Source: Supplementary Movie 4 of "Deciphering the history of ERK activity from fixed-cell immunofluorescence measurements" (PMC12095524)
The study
The authors film ERK kinase activity in living cells with a FRET biosensor, fix the same cells at once and stain them in repeated antibody rounds (cyclic immunofluorescence), to ask how ERK history and levels of ERK-regulated proteins relate in single cells.

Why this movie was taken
It shows the method in MCF7 breast adenocarcinoma cells (PIK3CA mutant) stably expressing EKAR3.1, one of three cancer lines compared. First part: live imaging, 20x, one image every 6 min, clock in hr:min; gray/light orange means low ERK activity, dark orange/red means high. EGF (0.1 ng/ml) was added at 3 hr. Later part: grayscale immunofluorescence images after fixation, with the stained protein named at top left (the last frame is DUSP6); these are not time points. The full panel covers 19 signalling-related proteins. Single panel; scale bar 100 µm.

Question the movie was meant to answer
How does ERK activity behave over time in individual MCF7 cells before and after EGF, and how does each protein stain look in the cells after fixation?

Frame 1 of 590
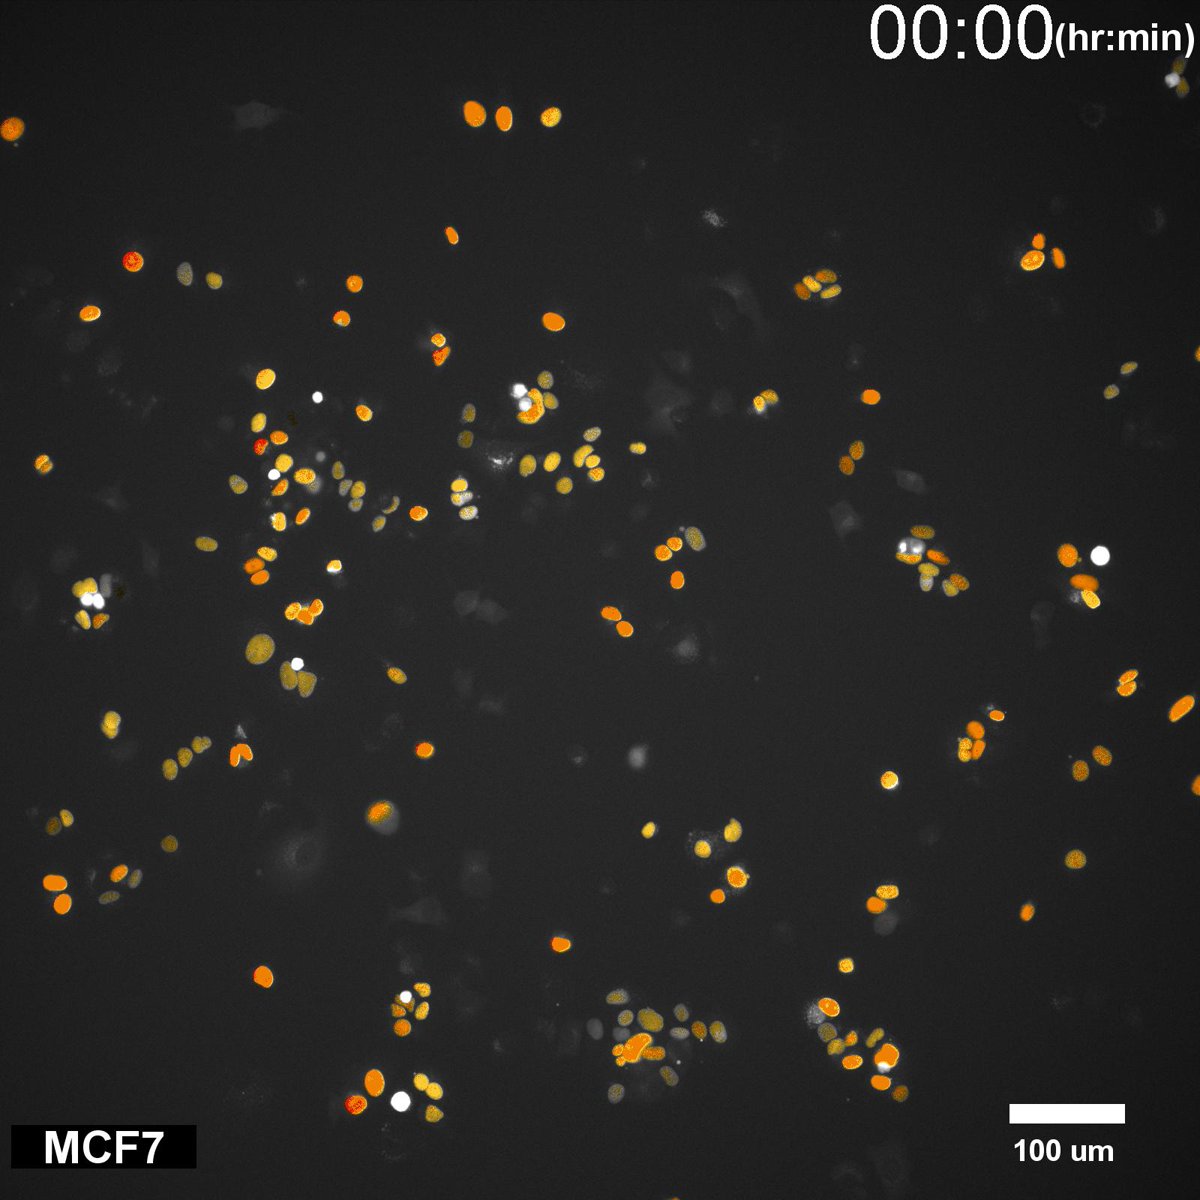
These are MCF7 breast cancer cells, luminal epithelial cells that grow in small adherent islands, each carrying EKAR3.1, a FRET biosensor that ERK phosphorylates. The signal fills compact oval nuclei and leaves most cell bodies dark, so the readout is essentially nuclear ERK activity. In the normal pathway, EGF binds EGFR, which drives RAS, RAF, MEK and then ERK; active ERK enters the nucleus and induces genes, including phosphatases such as DUSP6 that switch it back off. The PIK3CA mutation activates the parallel PI3K arm and does not by itself lock ERK on. The experiment will test how each cell responds to a low EGF dose at 3 hr, then relate that history to proteins stained in the same cells.

At time zero no EGF has been added, yet the cells are already unequal: many nuclei report low to moderate activity, others clearly higher, and a few are near the top of the scale. High and low nuclei sit side by side within one island, so a shared medium does not set a uniform level. Autocrine ligand, receptor abundance or asynchronous pulses could explain this, but one frame cannot separate them, nor exclude sensor differences between cells. The very bright, round bodies are probably rounded or dying cells.

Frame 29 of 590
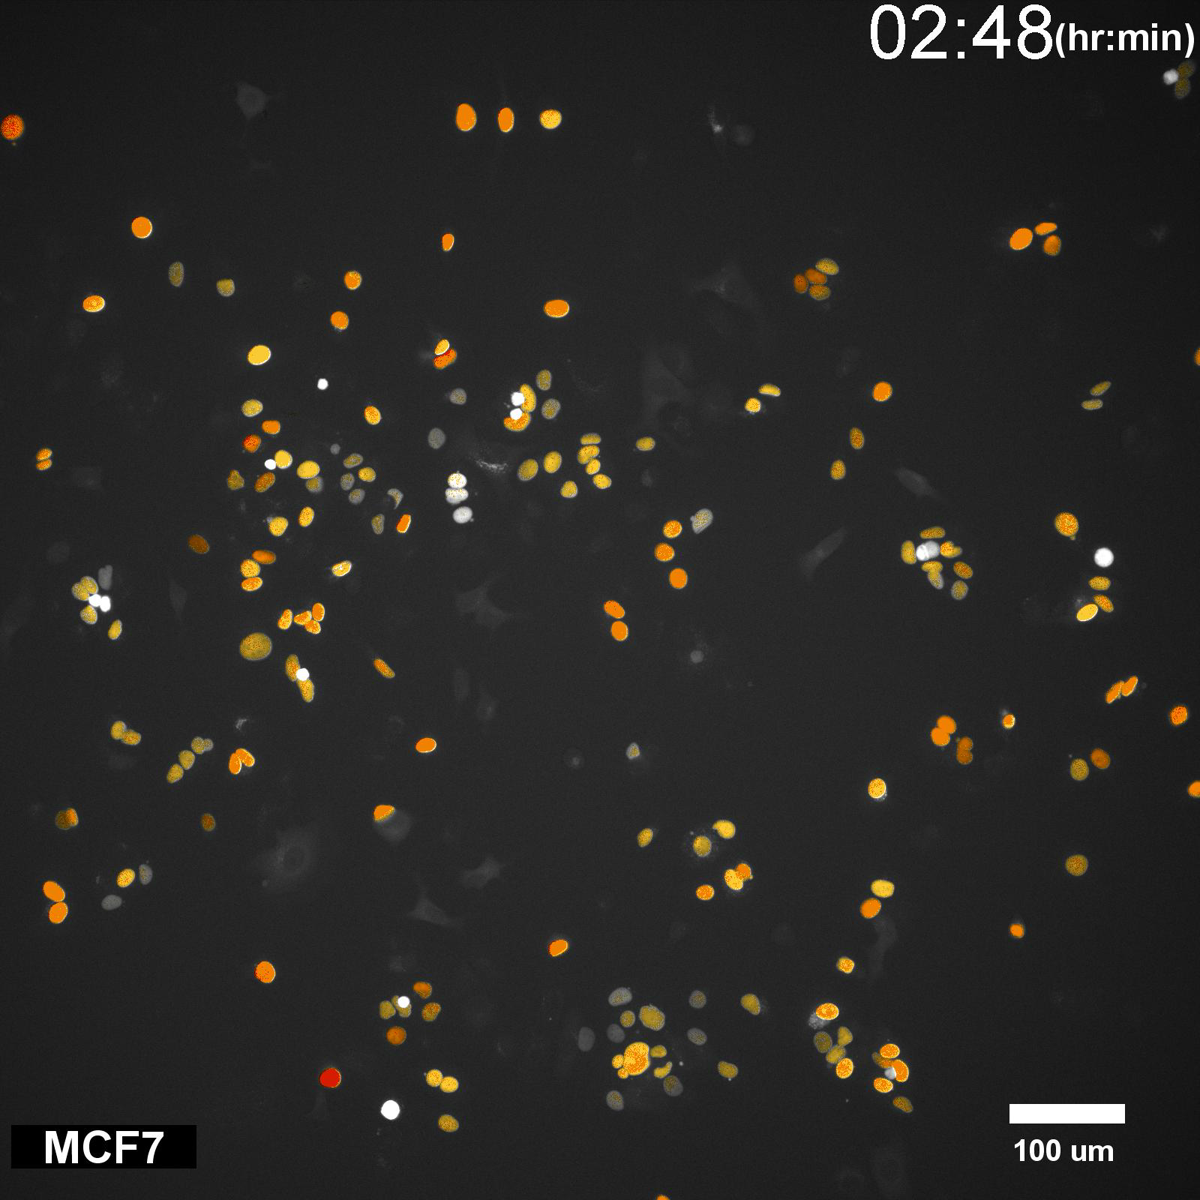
Before EGF arrives, the MCF7 cells hold a mostly stable but unequal ERK baseline. Many nuclei keep their rank for nearly three hours: weakly active cells persist at the edges of the large lower island while others stay strongly active. This favours lasting cell-to-cell differences, perhaps in receptor level or autocrine input, over pulses alone, though fixed differences in the sensor would look similar.

Some cells do shift. In a four-cell island, three neighbours rise together between 2:18 and 2:48, suggesting a locally released EGFR ligand, while a nearby pair falls over the first hour; a very active cell in the upper left drops between about 1:12 and 1:36 and then stays lower. With no added stimulus, these changes are spontaneous and local.

One cell beside a bright round body enters mitosis: its sensor spreads through a rounded cell by 0:30, and two daughters with a lower reading appear by 1:24. The mitotic high may reflect mitotic kinases acting on the sensor rather than ERK.

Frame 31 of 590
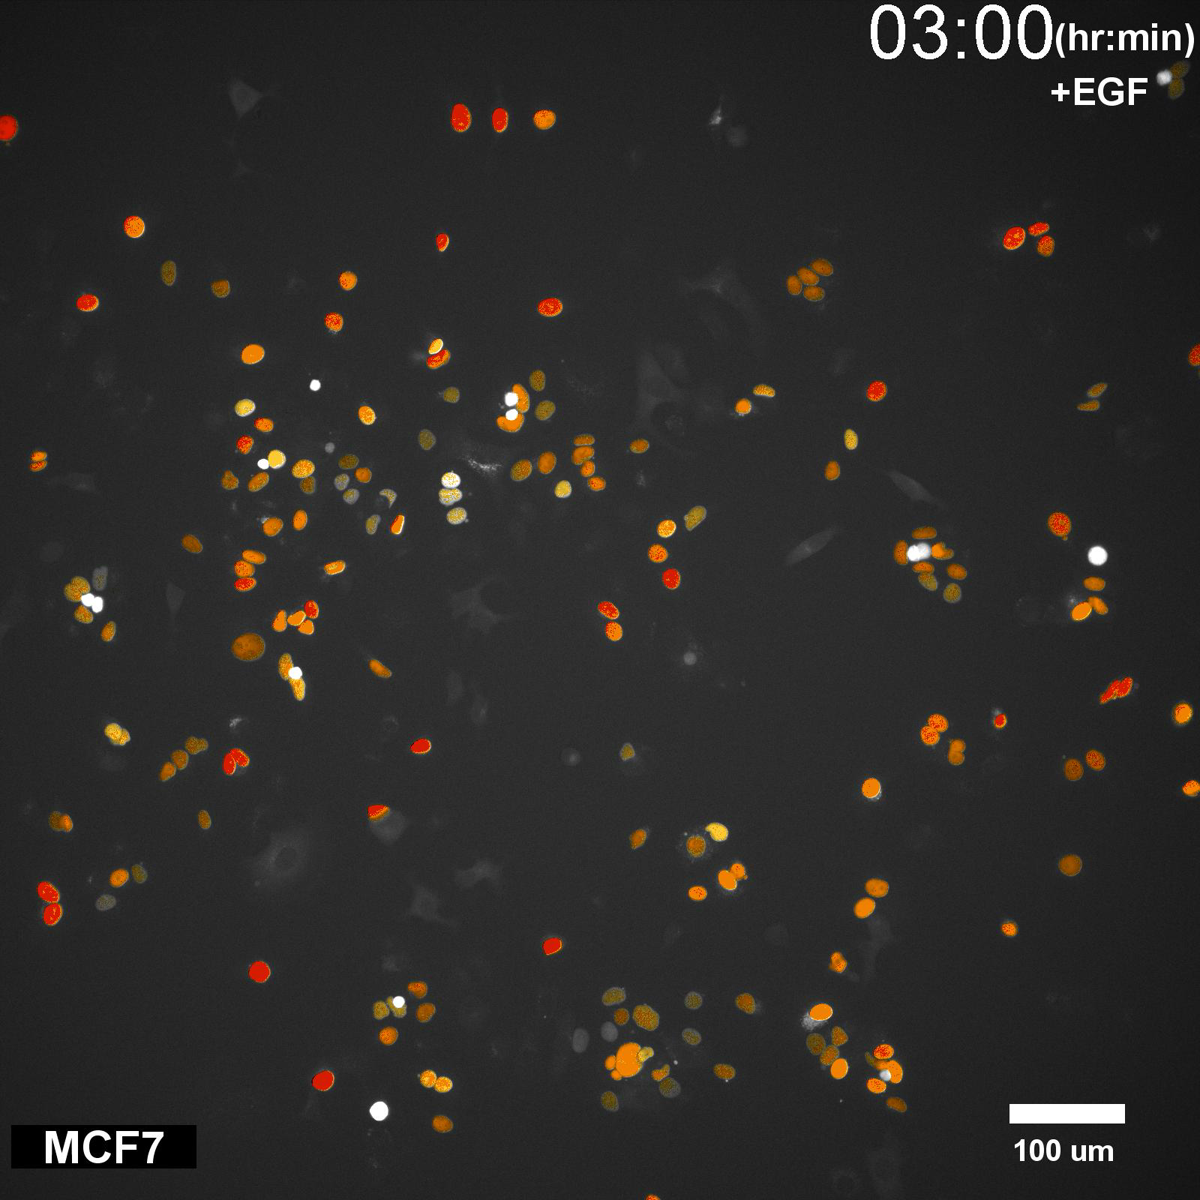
The MCF7 population switches ERK on almost together. From 2:48 to 2:54 the baseline holds, apart from a few isolated cells that rise by themselves. Then, by the 3:00 image marked +EGF, nuclei across the whole field report higher EKAR3.1 phosphorylation, in single cells and islands alike. Such breadth fits a ligand arriving everywhere through the medium, unlike the earlier local rises. A jump within one 6-min interval fits EGFR-RAS-RAF-MEK-ERK signalling, which needs no new protein synthesis; EGF was presumably added shortly before this image. Fluid handling could contribute, and only persistence or a no-EGF control would separate the two.

The response is graded and largely keeps the earlier ranking: many isolated or paired cells that were already active reach the top of the scale, whereas weak cells rise only to low or moderate levels, and some in the large lower island barely respond. Low EGF therefore probably adds to pre-existing differences, such as receptor level, rather than erasing them.

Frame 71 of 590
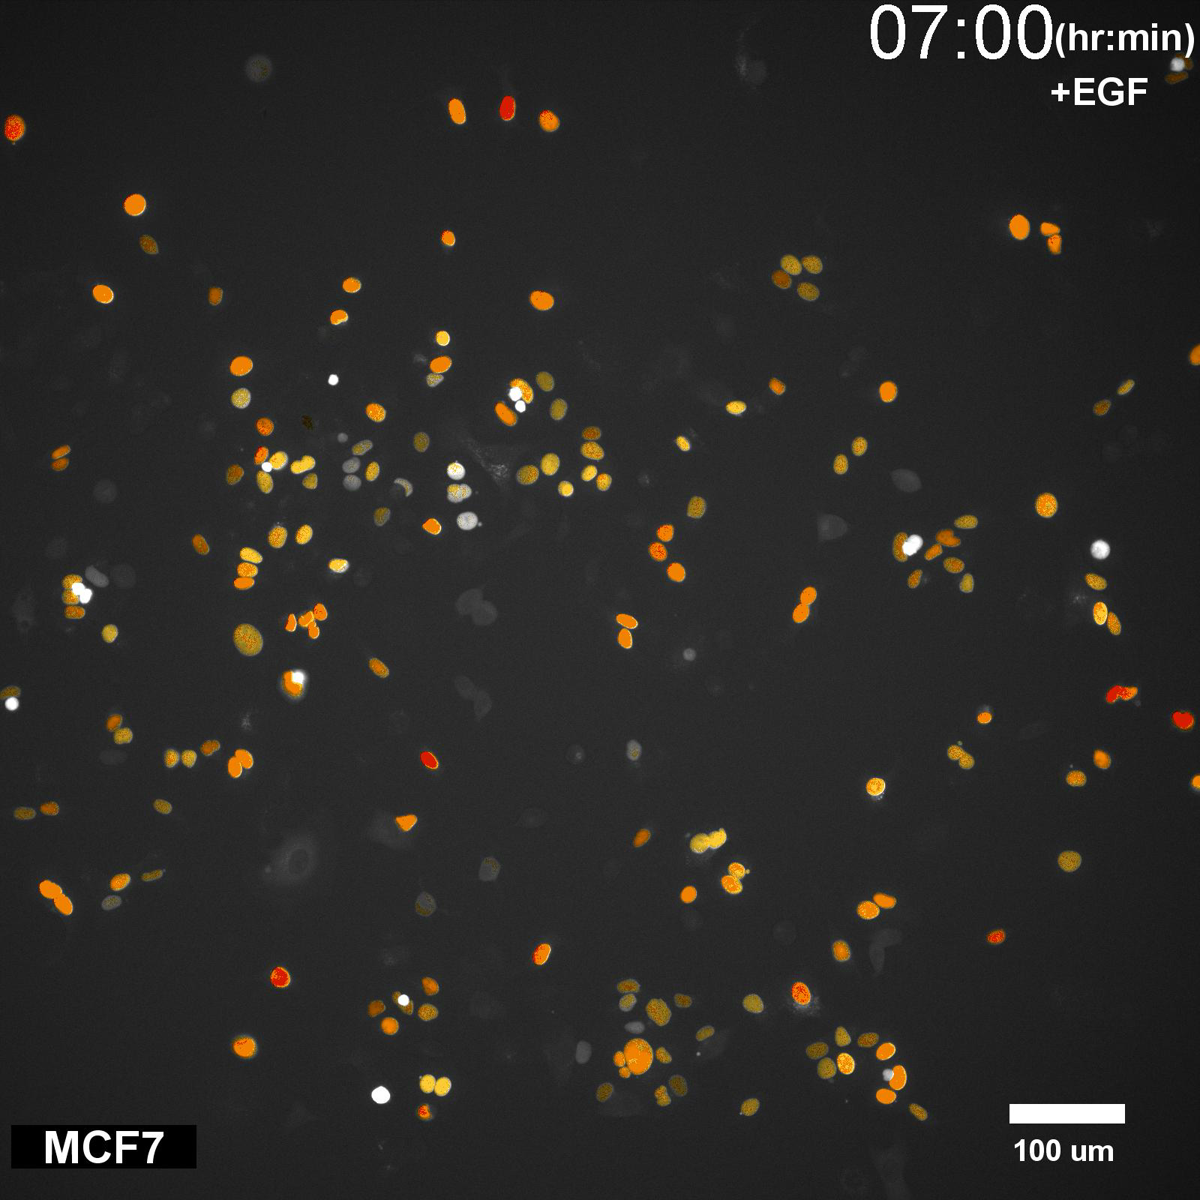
The MCF7 cells adapt to EGF: the shared ERK surge peaks at about 3:06 and begins to fade almost at once, giving way to lower, less synchronous activity. Averaged over 136 tracked nuclei, the EKAR3.1 reading has lost half of its transient part by about 4:00 and is nearly flat from about 5:40, still holding roughly a quarter of its rise above the baseline. A response that fades over more than two hours and settles above baseline favours a real EGF effect over a brief handling artefact. The decline probably combines EGFR internalisation, depletion of scarce ligand and negative feedback, including induced DUSPs, but the sensor cannot separate these.

Cells adapt at different rates, most passing their halfway point between about 3:24 and 5:20. One isolated cell on the right falls by 4:18, whereas a nearby pair stays near maximal until 5:42 before dropping by 6:18. A few nuclei remain high at 7:00, and one in the lower right rises around 6:18 and falls again, showing that cells can still pulse. The large lower island stays weak, so the earlier ranking partly survives.

The late-adapting pair also migrates together by roughly 150 µm. ERK can promote motility, but one pair cannot establish that link.

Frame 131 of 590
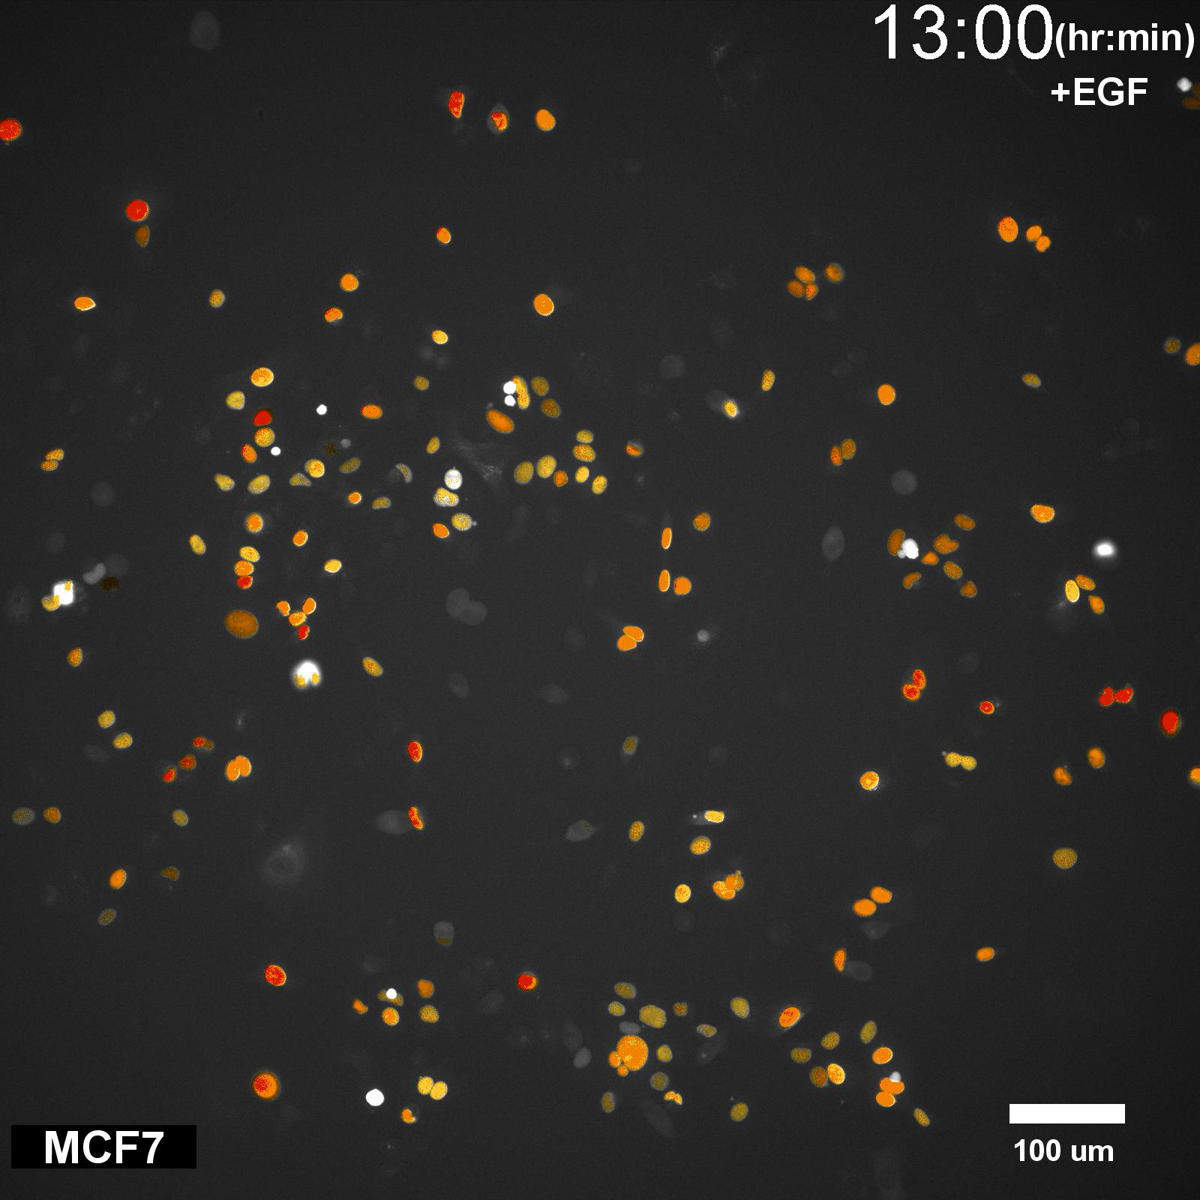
The MCF7 cells have moved from a shared EGF response to individual ERK programmes, and no second population-wide surge appears. Some cells pulse: one isolated lower-right cell falls from high activity after 7:00, reads lowest near 10:00, peaks again around 12:00 and falls by 13:00. Others sustain activity: a migrating pair on the right rises between about 8:00 and 10:00 and stays high, as does a small cell nearby, while the large lower island remains weak. Pulses may reflect negative feedback repeatedly switching the pathway off, and sustained cells may have stronger receptor input or weaker feedback.

Neighbours also rise together without new EGF: three cells on the left climb by 8:00 and are still high at 13:00, and a four-cell island in the upper right climbs from about 10:00. This supports local autocrine or paracrine ligand, though related cells may simply share inherited state. The migrating pair covers about 120 µm, but it was already moving before this rise, so high ERK was not required throughout its movement.

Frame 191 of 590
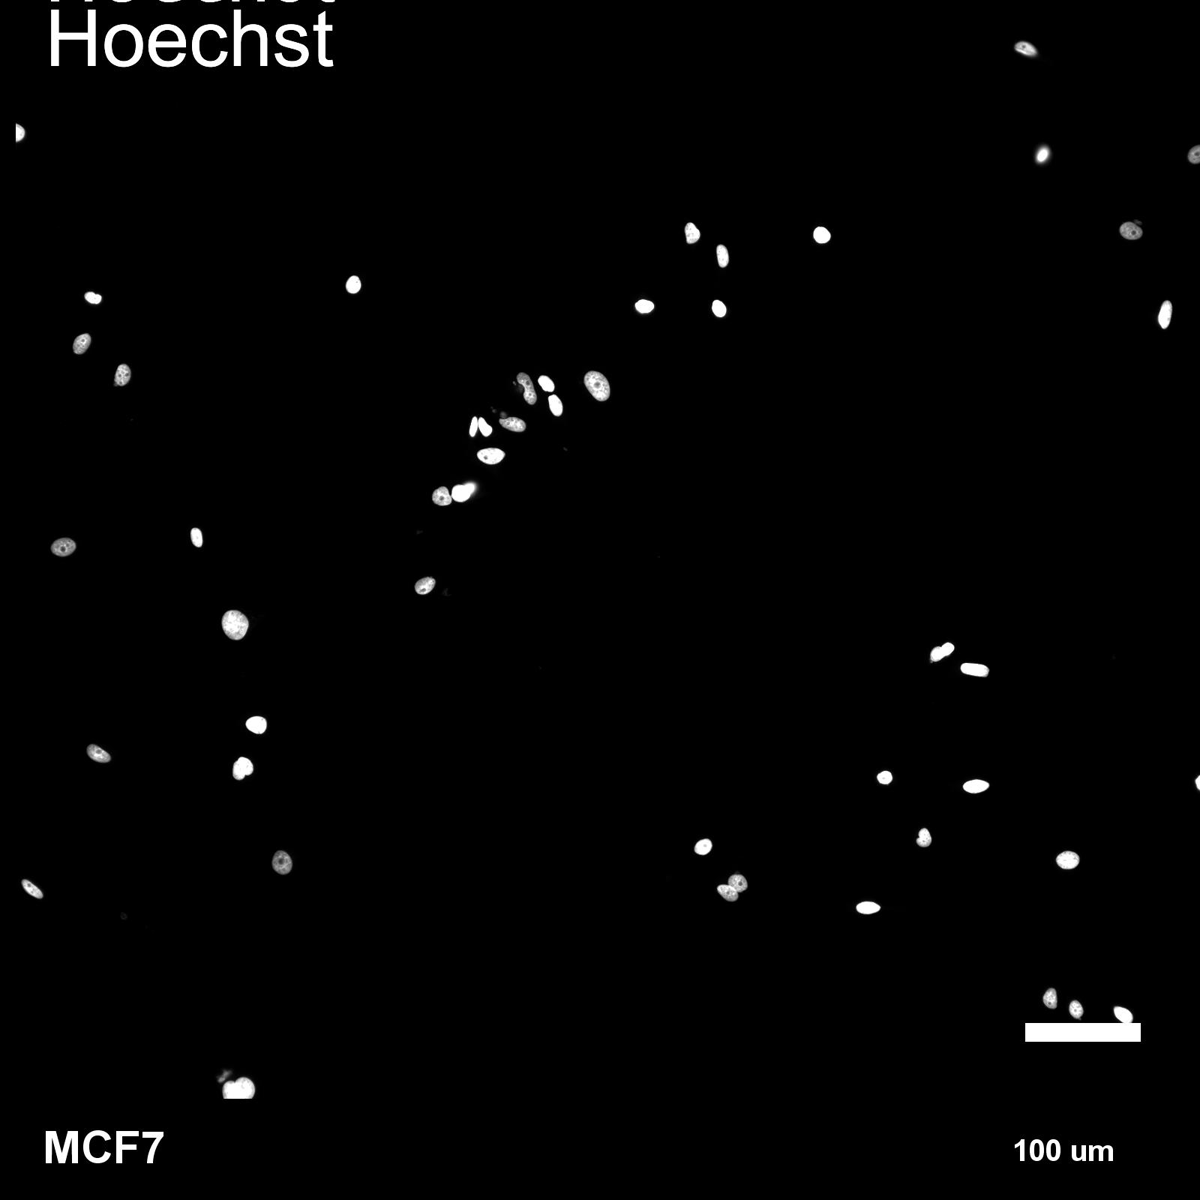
Between 13:00 and 18:54 the MCF7 cells keep their individual ERK programmes. At 13:00 the plate was evidently moved, because the whole field jumps much as it did at 3:00, yet average EKAR3.1 dips slightly instead of surging; A549 cells imaged on the same plate behave alike. Movement alone therefore does not explain the 3:00 surge. The migrating pair on the right dips near 14:00, then stays near maximal from 16:00. The upper-right four-cell island reports more activity by 17:00, while the large lower island stays weak. One cell rounds up around 15:00 and stays round without daughters, more suggestive of death or delayed mitosis. An upper-left cell instead divides: its sensor floods the cell at 16:12 as the nuclear envelope breaks down, it splits at 17:24, and two daughters rebuild nuclei by about 18:30.

The cells are now fixed, and Hoechst marks their DNA, not ERK activity. About sixteen of nearly fifty nuclei, including a large one on the left, several in a central cluster and a touching pair at the lower centre, lie on reporter-positive live nuclei, so these have an ERK history. About thirty others, including a large nucleus just right of the cluster, lie where no reporter-positive nucleus was seen; they are probably cells without detectable EKAR3.1 and have no usable ERK record. Conversely, more than a hundred reporter-positive nuclei, including the weak lower island, are gone, probably through detachment during fixation or washing, though selective display is possible. Some nuclei show dark spots, likely nucleoli, whereas others stain uniformly bright, perhaps from compact chromatin or display saturation.

